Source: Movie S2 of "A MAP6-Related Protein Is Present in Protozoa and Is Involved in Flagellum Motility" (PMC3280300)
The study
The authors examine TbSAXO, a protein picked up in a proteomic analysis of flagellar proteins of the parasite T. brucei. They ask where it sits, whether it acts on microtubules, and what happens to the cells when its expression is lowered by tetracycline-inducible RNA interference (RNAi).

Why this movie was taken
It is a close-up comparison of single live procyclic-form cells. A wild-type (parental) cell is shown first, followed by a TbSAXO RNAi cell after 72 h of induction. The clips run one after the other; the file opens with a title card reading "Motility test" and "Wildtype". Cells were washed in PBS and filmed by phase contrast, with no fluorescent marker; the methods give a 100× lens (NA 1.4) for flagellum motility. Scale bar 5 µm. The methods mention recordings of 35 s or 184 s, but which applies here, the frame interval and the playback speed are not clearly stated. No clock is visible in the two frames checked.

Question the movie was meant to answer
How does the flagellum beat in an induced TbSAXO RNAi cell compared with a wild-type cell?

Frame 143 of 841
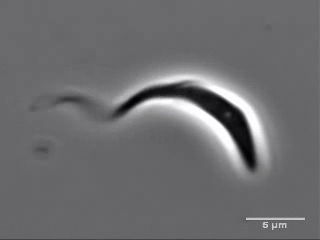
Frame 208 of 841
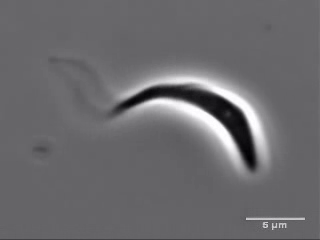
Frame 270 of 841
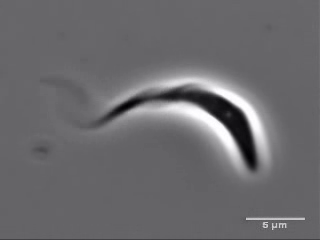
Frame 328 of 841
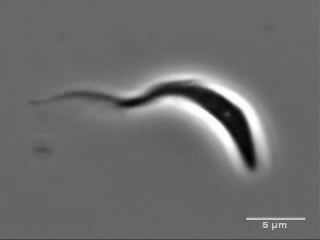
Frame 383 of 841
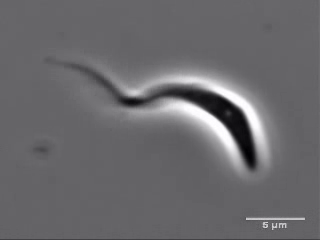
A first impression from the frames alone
The depleted flagellum holds strong bends for many frames and then moves in irregular bursts, as if bends form but are not released. Recorded in the earlier summary; these frames are not on the present sheets, so I could not re-inspect them. A hooked shape lasts through much of frames 535-557, with further lingering around 611-665 and 717-773. The parental cell turns over a bend in about six to eight frames. From established knowledge, paralysis from lost motors or ATP would be expected to give weak or absent bending, or rigor. Strong bends that persist and then resume point instead (inference) to faulty switching between opposing doublets, or to altered doublet stiffness that traps the bent state. That is more specific than 'reduced motility' and fits loss of a reported microtubule-stabilising axonemal protein. It rests on one cell, and poor health or a hook caused by out-of-plane rolling remain possible.

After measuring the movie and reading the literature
Knockdown parasite's flagellum lingers in hooked poses
In the one TbSAXO-knockdown parasite filmed close up, the flagellum lingers for tens of frames in a curled pose that slowly opens and closes and then changes abruptly, unlike the fast regular beat of the one wild-type cell shown.

What cannot be tested comes first. The movie compares one wild-type cell with one induced TbSAXO RNAi cell. No uninduced cell is shown and playback speed is unstated, so neither cause nor duration in seconds can be settled.

What is seen is narrower than the first report. Of three episodes claimed, two show a sharp hook that lingers, 535-557 and 717-773. The third, 611-665, is mostly out of plane and is not counted. In a box over the free flagellum, a pose stays similar for at most 4 sampled frames in the wild-type cell but up to 15 in the RNAi cell. A wider box had given the opposite ranking because it contained the still wild-type body, so the box matters. No frames are duplicated, and the hook is sharp where the wild-type flagellum is smeared, so it is not a video stall.

The claim that bends form but are not released fails. The hook is present at 527, open at 531 and back at 535. At 555-561 its centre shifts about 1 um toward the base. Between 585 and 587 the whole anterior end changes shape. The hook also opens and closes throughout.

I first thought the proximal flagellum was held while the tip stayed active. That is true of one of two traced windows, and the wild-type cell shows a similar rise in motion toward the tip. I therefore dropped it as a feature of the knockdown.

The wild-type cell's apparent period of 6.5-7.9 frames is probably an alias of a faster beat, since its flagellum moves within single frames. It is not a safe yardstick.

The proposed mechanism, failed switching or altered stiffness, is untested. Released and travelling bends speak against a lock. Uninduced cells sediment exactly like induced ones in Figure 6c, which the authors attribute to leaky RNAi. Figure S4 gives fixed cells only. Movie S1 shows curled flagella in three other RNAi cells, but as repeated time-lapse images it cannot resolve a hold.

The paper already says the beat is uncoordinated and slower without paralysis, and suggests a role in rigidity. Irregular twitching after TbIC138 knockdown, raised static curvature after TbLC2 knockdown and a static/uncoordinated class in Leishmania make this a known kind of phenotype. What is left is a finer description of one cell: hooked poses that linger and then let go. Many induced, uninduced and parental cells, filmed fast and traced, would be needed to make more of it.

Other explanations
1. Faulty switching between opposing doublets traps bends: about 10% as the specific cause. For: strong bends linger. Against: they release, re-form and shift. Sliding not measured.
2. Altered doublet stiffness: about 15%. For: the authors suggest TbSAXO sets microtubule rigidity. Against: nothing; stiffness is not measured.
3. Cell-line, PBS or slide effect, poor health, or adhesion: about 35% as contributor. For: 1 cell, PBS wash, uninduced line sediments equally. Against: the WT cell in the same protocol, also staying in place, beats regularly.
4. Rolling or out-of-plane motion mimicking a hold: about 10% for 535-557 and 717-773, about 50% for 607-671.
5. Stroboscopic or duplicated-frame artefact: under 5% (no duplicates; no smear).
6. Clips played at different speeds: about 10%. It would change 'slower' and run lengths, not the irregularity.

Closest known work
Nearest: PMC3280300 (source, opened): reports the uncoordinated, slower beat in this movie; left over is only the lingering and release of hooked poses, in 1 cell.
PMC4640498 (opened, passages): TbIC138 RNAi gives slow twitching and irregular beating, then immotility. Same class of phenotype, different protein; no bend dwell in passages read.
PMC9536576 (opened, passages): TbLC2 knockdown raises static (time-averaged) curvature and asymmetry, with faster beating.
PMC11971395 (opened, passages): Leishmania beat classes include 'low-frequency aperiodic movement, static/uncoordinated'; this behaviour fits.
PMC10460401 (opened, passages): FAP106 knockdown, beating flagellum with little directional motility.
PMC3555736 (opened, passages): abstract on TbSAXO in motility; no waveform detail seen.
PMC7617938 (opened, one passage): 'SAXO' not matched in the text available.

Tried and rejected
Wide-box run-length test: WT had longer runs, because the WT body filled the box; replaced by a free-flagellum box, which separates the cells. That box was chosen after the first failed, on one cell each. Proximal/distal uncoupling: dropped as knockdown-specific after the WT control. Movie S1 runs were computed before collapsing repeated images and are not evidence. First curvature script failed, rerun in a check. Ridge traces in 717-741 and 765-773 miss the tip. Conversion to seconds and the 6-8 frame WT period as a true beat time: rejected. One row of a check labelled 527-533 actually covers 527-561 and is not used.

